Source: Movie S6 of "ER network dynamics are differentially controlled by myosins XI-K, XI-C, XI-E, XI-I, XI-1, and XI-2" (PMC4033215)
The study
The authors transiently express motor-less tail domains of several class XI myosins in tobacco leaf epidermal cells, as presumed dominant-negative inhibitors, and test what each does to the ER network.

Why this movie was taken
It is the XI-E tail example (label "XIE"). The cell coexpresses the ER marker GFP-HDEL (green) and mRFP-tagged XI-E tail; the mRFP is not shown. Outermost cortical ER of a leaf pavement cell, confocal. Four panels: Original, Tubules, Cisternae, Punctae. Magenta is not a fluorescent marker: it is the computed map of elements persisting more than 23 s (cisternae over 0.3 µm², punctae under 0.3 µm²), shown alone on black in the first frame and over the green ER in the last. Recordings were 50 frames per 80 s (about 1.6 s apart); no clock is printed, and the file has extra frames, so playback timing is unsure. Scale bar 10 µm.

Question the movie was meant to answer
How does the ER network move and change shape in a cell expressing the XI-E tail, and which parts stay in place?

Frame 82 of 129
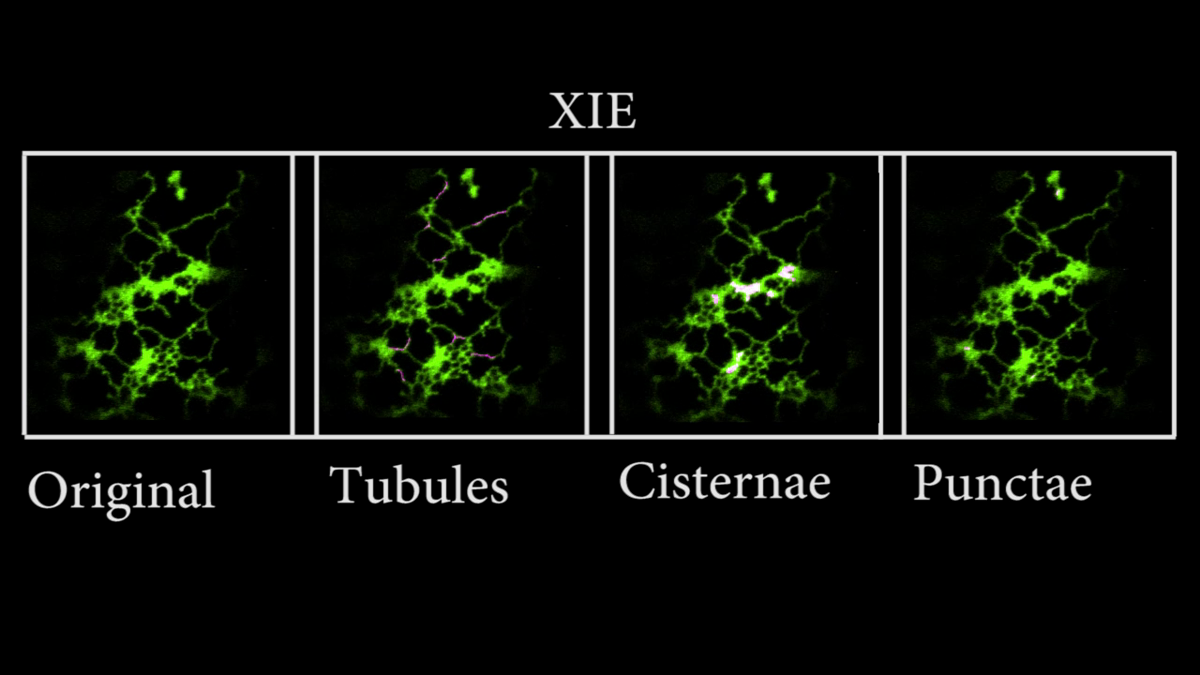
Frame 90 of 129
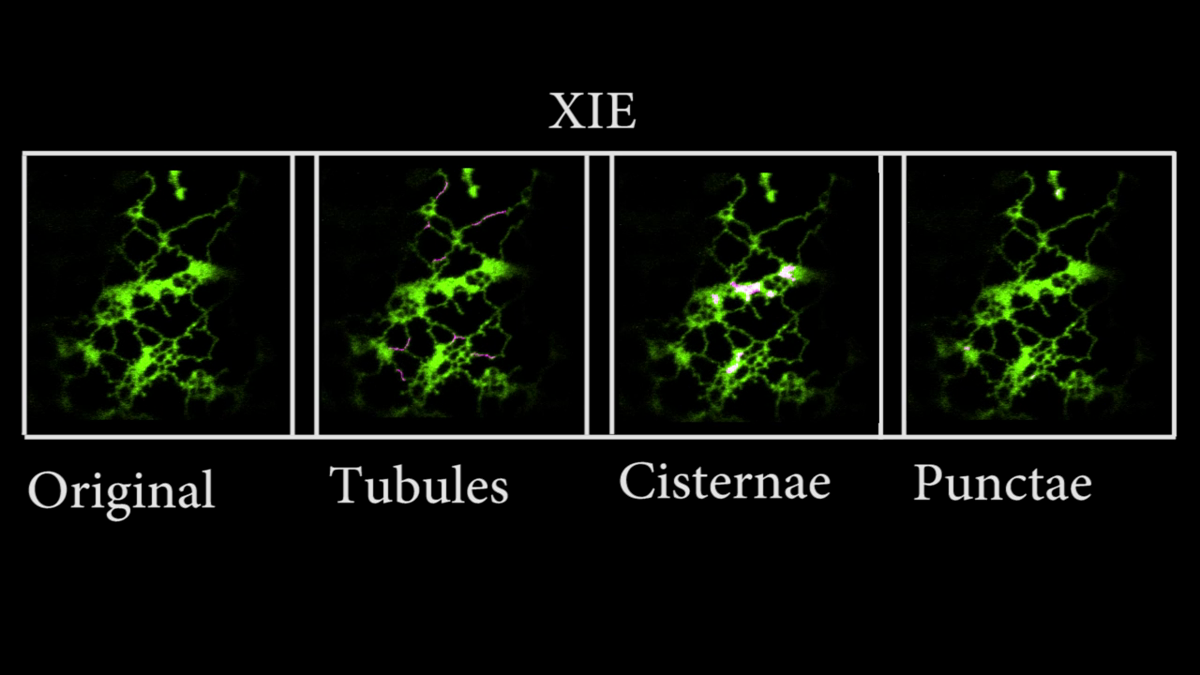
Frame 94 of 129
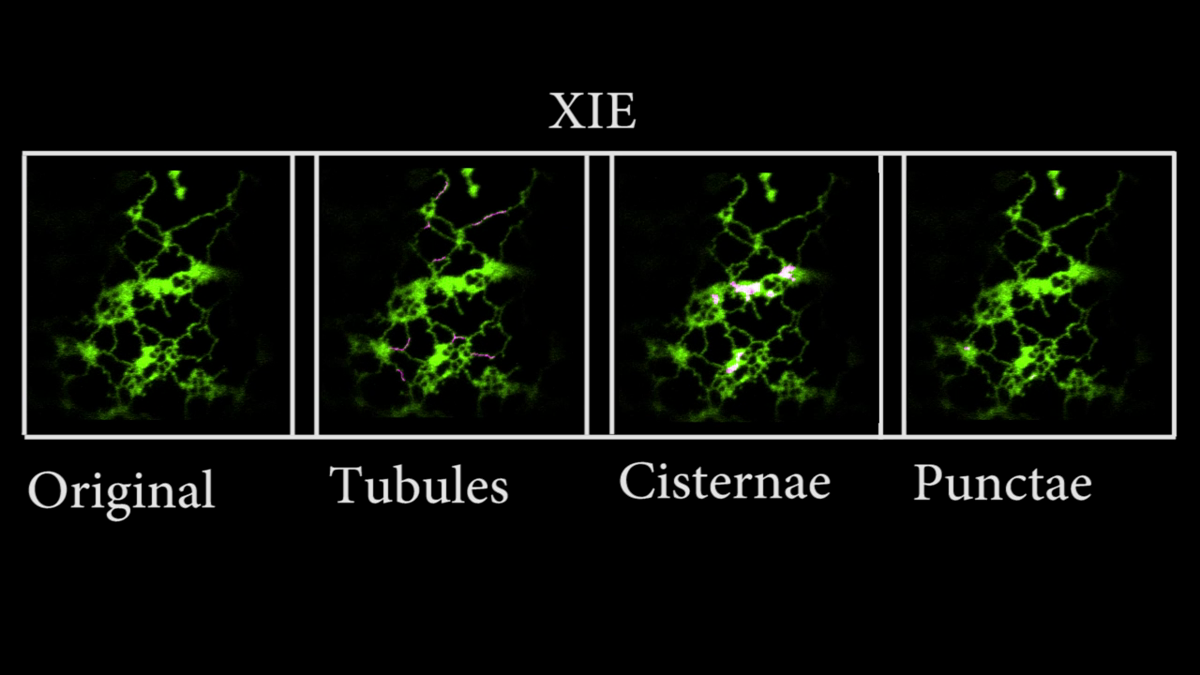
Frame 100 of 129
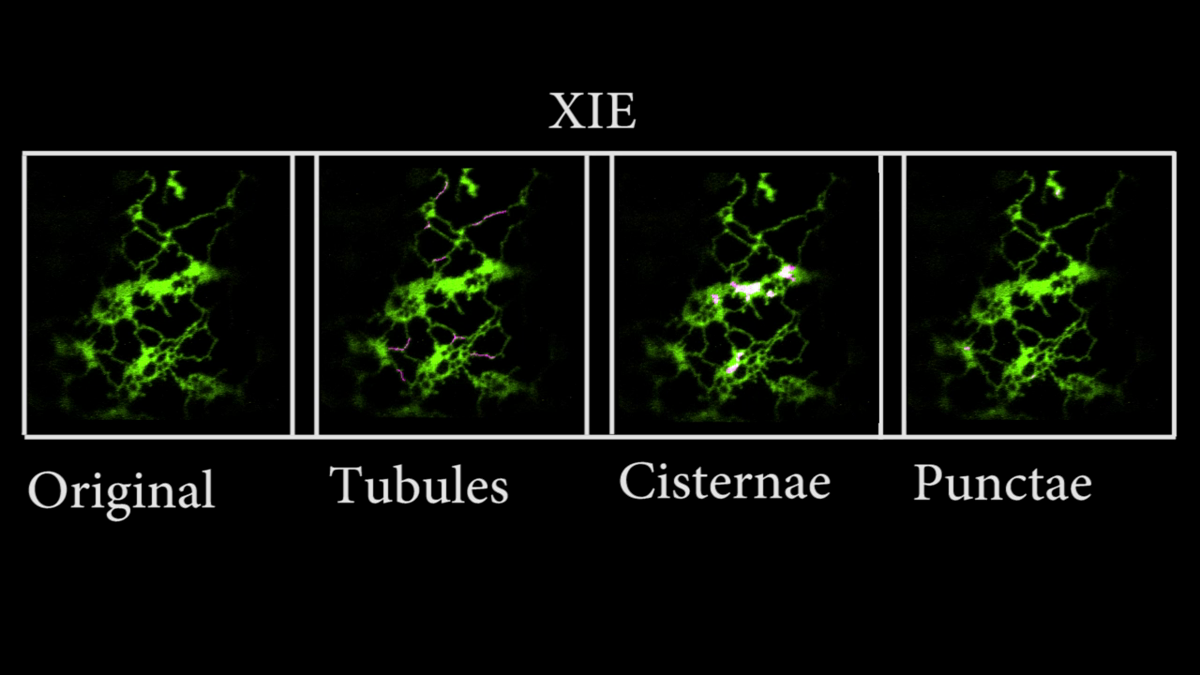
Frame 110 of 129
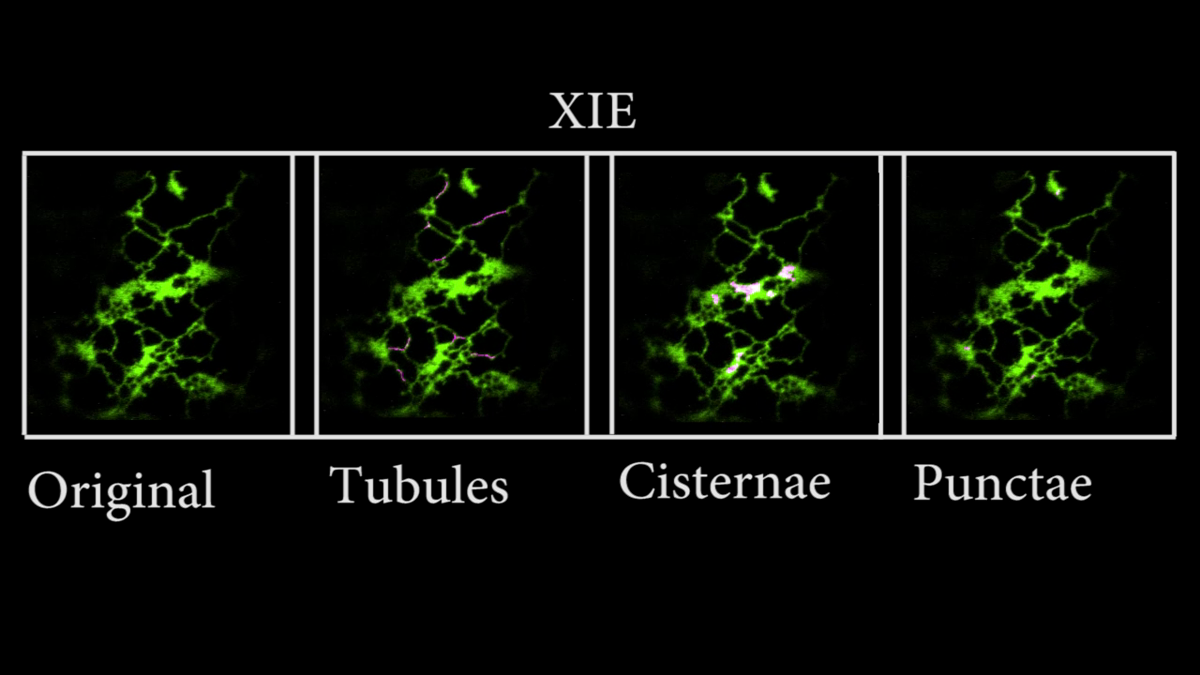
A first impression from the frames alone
One tubule becomes two parallel tubules within seconds, then a single strand again. The frames show a kinked strand turning into two nearly parallel tubules along most of its length (about 4 µm over one or two recorded images, clear at 100 and 102), then narrowing to one slim strand by about 110. The same tubule had received a swelling earlier and held a small triangular mesh at its upper junction. Two explanations seem possible: the narrow mesh unzipped along the whole tubule and rezipped, or a second tubule was pulled along the first on the same track. The first would mean the apparent single tubule was already two closely apposed tubules below the resolution limit, so some 'tubules' in such maps could be hidden slits. The change and its reversal are seen; the mechanism is inference.

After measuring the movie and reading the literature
A membrane tube briefly runs double, then single
In one movie of a plant cell, part of a thin membrane tube became two side-by-side tubes for about five to eight seconds while its brightness roughly doubled and then fell back, which suggests that a second tube was briefly added rather than a hidden pair coming apart.

The cortical ER is a net of thin tubules joined at three-way junctions. The first reader saw one tubule become two parallel ones and then one again, and asked whether some single-looking tubules hide close pairs.

What cannot be settled comes first. The mechanism is untested: the key step falls between two images about 1.6 s apart, with no cytoskeletal marker and no z-stack. It is one event in one cell.

The doubling is real. A single kinked strand at frame 96 has a companion along its lower half at 98, and two strands run along about 4 µm at 100 and 102. Drift and brightness changes are too small to explain it. The return is partial: the lower half is single by 108, but the upper half stays double in most later images.

The brightness test proposed by the reader can be made here. The lower half gave 42 ± 6 units in 14 images before, 90 ± 4 in 3 images during and 40 ± 7 in 11 images after. Isolated tubules had a median of 33, and none of 42 measurements reached 80. A pair coming apart should keep its signal; this strand doubled and halved. So the strand just before the split was probably one tubule. Two facts limit this. The reference tubules are assumed single. And about double signal without a resolved pair occurred at 104-106 and in nine earlier images during a swelling, so a strand can carry a pair's worth unresolved.

Where did the second tubule come from? A free-ended side branch stood there from the start. The gap to the base filled at 98, the gap to the opposite tubule at 100. The base connector was weakest at 100, as if a junction had slid away from it, but was near normal at 98 and 102. Junction sliding is therefore my preferred route at even odds only; growth of the branch is the main rival.

In the XI-C movie a junction visibly slides and leaves two tubules, with signal from 23-31 to 61-91 units, though the reference there is noisy and the pair does not close again. That is one of five other movies; control and XI-2 examples are by eye.

The source paper names lateral sliding and itself warns about parallel tubules below resolution. Its figures and supplements that I opened cannot show an event this brief. A plant ER review describes sliding and end-on fusion. This is a measured example of a known rearrangement; a lasting change in attachment is possible but not shown.

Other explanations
1. Stub grows to the base and fuses, then retracts. For: stub present; lower gap fills first; connector still normal at 98. Against: connector minimum at 100; no growing tip seen. 30%.
2. Hidden pair below resolution unzips. For: the lower half carries about double signal with no resolved pair at 104-106 (2 of 2 images) and in 9 earlier images, so unresolved pairs or swellings can look like one strand. Against: just before splitting (70-96) all 14 images were 55 or less, within the single-tubule range apart from two (about 55), and the upper bright strand did not dim when its partner appeared (81 at 96, 80 at 100, 85 at 102). If all the reference tubules were pairs the test would fail. 8%.
3. Second tubule rising from below. Not tested (no z-stack). The section is 2-3 µm thick by the Methods and the strand is sharp when first seen. 7%.
4. Tubule swing during scan, drift or display. Two strands over three images, doubled signal, drift 0.1 px or less. 2%.
Remainder (other): about 3%.

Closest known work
Nearest: PMC5216105 (opened in part), plant ER review. Same: lateral sliding at connection points forming junctions and polygons; Fig. 2 legend shows end-on fusion of tubule branches in a myosin triple mutant; Table 1 says XI-C/XI-E tails decrease sliding. Differs: no brief doubling along a tubule and no signal measurement in the passages read. Left as new: one measured example of doubling and partial return in an XI-E cell.
PMC11494354 (passages): mammalian ER; tension-driven junction sliding, loop closure, growth and retraction. Differs: animal cells, no such slit in passages read.
PMC6395764 (passages): plant ER; tubule sliding, sub-resolution matrices, integrated intensity as a width measure. No such event in passages read.
PMC6314542 (abstract; passages): dense tubules mistaken for sheets; not pairs posing as one tubule.
PMC4033215 (opened): source, with the caveat above.

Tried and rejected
Automatic slit search in six movies: it found the target for only 3 images and otherwise followed crowding, so its counts are not rates; its S2 image list was irregular. It only proposed candidates checked by eye. Connector dimming as proof of sliding: weakened, since only 1 of 3 split images is clearly low. Stub link as a test of branch exchange: inconclusive. Window 6-12, nearest the base, gives only a 1.7-fold rise. Scale bar in a check failed, redone; panel registration not used; text extraction of S2 and S4 was empty, so pages were viewed.

